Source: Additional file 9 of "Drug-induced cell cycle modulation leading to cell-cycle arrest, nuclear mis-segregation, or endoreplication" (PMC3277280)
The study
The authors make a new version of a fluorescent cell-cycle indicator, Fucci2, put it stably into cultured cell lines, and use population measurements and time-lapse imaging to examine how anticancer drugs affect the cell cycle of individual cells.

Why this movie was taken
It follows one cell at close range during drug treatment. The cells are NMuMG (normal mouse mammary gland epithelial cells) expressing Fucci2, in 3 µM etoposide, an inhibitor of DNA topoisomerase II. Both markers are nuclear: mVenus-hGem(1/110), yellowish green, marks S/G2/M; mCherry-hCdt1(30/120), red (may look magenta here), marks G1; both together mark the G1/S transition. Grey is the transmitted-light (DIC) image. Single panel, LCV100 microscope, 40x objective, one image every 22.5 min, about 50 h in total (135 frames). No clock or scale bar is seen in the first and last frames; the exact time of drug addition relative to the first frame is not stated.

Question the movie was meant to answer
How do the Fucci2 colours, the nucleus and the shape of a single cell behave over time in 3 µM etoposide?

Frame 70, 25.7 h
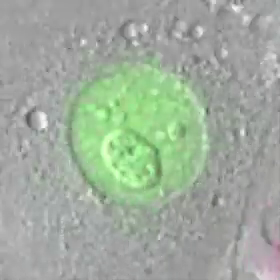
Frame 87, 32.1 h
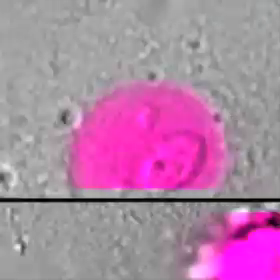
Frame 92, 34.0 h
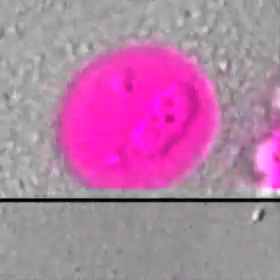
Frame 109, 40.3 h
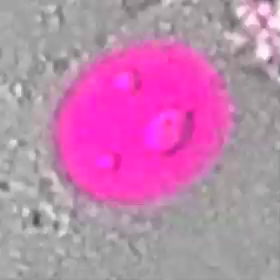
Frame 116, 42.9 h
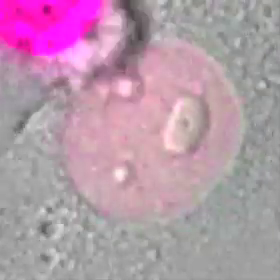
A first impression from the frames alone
Nuclear rotation appears gated by cell-cycle state: persistent in S/G2, reversed and halted across the mitotic skip, resumed in the second S/G2. Seen: the nucleoli circle as a rigid set in one direction while mVenus-hGem is high (about 2.4 turns from 13 to 25 h). They come nearly to rest as mVenus-hGem falls, swing back about 50 degrees by 28 h as mCherry-hCdt1 rises, and barely turn through the G1-like period. They then swing about 140 degrees in the original direction at 47.0-48.1 h, once mVenus-hGem is back. That last burst is faster than the first-period average of about 70 degrees per hour. Known: actomyosin flow and microtubule motors can turn nuclei in spread cells. Inference: the drive or the nuclear anchorage may change between the S/G2-like and G1-like states, for example through actin-cap or LINC attachment, centrosome state or contractility. Coincidence with changes in spreading or neighbour contact is the main alternative, and this is one cell.

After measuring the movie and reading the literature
Nucleus spins, stops when cell-cycle colour switches
In one drug-treated mammary cell the nucleus turned clockwise about two and a half times, stopped as the cell skipped division, and later turned again in one short burst, but the one other cell that could be followed shows that such turning is not strictly tied to cell-cycle phase.

Missing or adverse tests first. A cell-cycle gate needs many cells in both reporter states, an untreated control, matched spreading and a perturbation; none is available. The one comparison that could be run went against it: in Additional file 11 the nucleus turns about 95-100 degrees clockwise while mCherry-positive (frames 134 to 146-149). Green is not sufficient either: in the main movie the nucleus makes no net turn for most of its second green phase, and in file 11 it is already still before hGem falls.

What is seen. The followed NMuMG cell in 3 µM etoposide has one large nucleolus and two small ones, so orientation can be read. Frame-to-frame registration, tested by de-rotating the frames, confirms the first reader's description in this one cell. From 13.1 to 24.8 h, with mVenus-hGem high, the nucleus turns clockwise by 867 degrees, 75 degrees per hour. It stops just as hGem begins to fall, swings back 67 degrees while mCherry-hCdt1 rises, and shows a net change of only 11 degrees from frame 92 to 114. After hGem returns it stays put for about 3.4 hours, turns 143 degrees in 1.1 hours, and rests again. That is a burst, not a resumed steady rotation. The first ten hours could not be measured.

What is left of the interpretation is an association in two cells. Both nuclei were at rest at the green-to-red change (2 of 2, measured). Full turns were seen only when green: measured in the main cell, by eye in file 11, where automatic matching did not confirm them. Shape and crowding change in the same interval: the turning nucleus is round (axis ratio 1.07), the still one oval (1.17-1.21), yet it was roundest (1.03) during the stop, and speed hardly follows axis ratio (rho -0.18). These factors cannot be separated here. The other movies opened do not resolve nucleoli in intact nuclei. The force and the anchorage are untested.

The source text found does not mention rotation; the galleries of these two cells (Additional files 8 and 10) show it without comment, and Figures 5 and 6 do not plot it. The behaviour itself is known: isolated Caco-2 cells rotate their nuclei clockwise at about 50 degrees per hour until division, with actomyosin implicated (PMC12387757). G2-specific dynein loading on nuclear pores (PMC2850381) is a possible phase-dependent drive, by inference only. What remains new is the reporter state read beside rotation through a skipped mitosis, in two cells. I judge it a real, well-resolved new case of known nuclear rotation, with a possible phase bias and no strict gate.

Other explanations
1. True cell-cycle gate (about 8%). For: the main cell's coincidence; |speed| correlates with green index (rho 0.50, 71 autocorrelated frames of one cell). Against: rotation while red in file 11, still periods while green in both cells.
2. Nuclear shape, neighbours or spreading as main modulator (about 45%, compatible with the best explanation). For: axis ratio 1.07 when turning, 1.17-1.21 in still red and early second green, 1.11 in the burst; neighbours and debris touch the nucleus from about frame 86. Against: the nucleus is roundest (1.03) during the stop; |speed| versus axis ratio rho -0.18, p=0.13; file 11's first red nucleus is round and nearly still (within about 17 deg for frames 37-43; later frames disturbed by a neighbour).
3. Enlargement with time: area doubles (rho -0.28). Against: the fastest turn is late, at 47-48 h.
4. Artefact (under 3%): de-rotated landmarks exclude it.
5. Whole-cell turning: unlikely, since a vesicle chain at frames 60-74 seems to drift the other way (by eye; not quantified).
6. Etoposide effect: cannot be tested, as no untreated nucleus was resolved.

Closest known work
Nearest, opened (passages read): PMC12387757 (eLife 2025). Singly isolated Caco-2 cells show clockwise nuclear rotation in DIC, about 50 deg/h on average, for more than 8 h until division, resuming afterwards; actomyosin implicated; speed depends on coating. Same: epithelial cell, clockwise on screen, similar speed, stop and restart around a cell-cycle event. Different, left as new: Fucci state read alongside rotation, in an endoreplicating etoposide-treated cell that skips mitosis, with rest and brief reversal at the switch. Handedness of the present movie is unverified.
PMC2850381 (PLoS Biol 2010, searched for 'rotat'; abstract): G2-specific BICD2/dynein at nuclear pores; passages found report no nuclear rotation.
PMC10140047 (abstract opening only): BICD2 phosphorylation and dynein in G2.
Seven searches gave no paper on nuclear rotation against Fucci state.

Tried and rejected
Tracking file 11 in its green period: consecutive-frame correlations 0.2-0.4 and direct matching inconsistent, so green turns there rest on reading by eye. Its +133 deg red estimate was replaced by about 95-100 deg. Main movie before 10 h and across the grid gap: unreliable. Files 3, 5, 6: nucleoli not resolved. Frames 115-117: segmentation failed at colour crossover, centre fixed to the crop centre. Frame-level correlation as proof of gating: rejected, one cell's frames are not independent. Tests needed and not possible here: many cells in both states, untreated control, matched spread area, cytoskeletal perturbation.

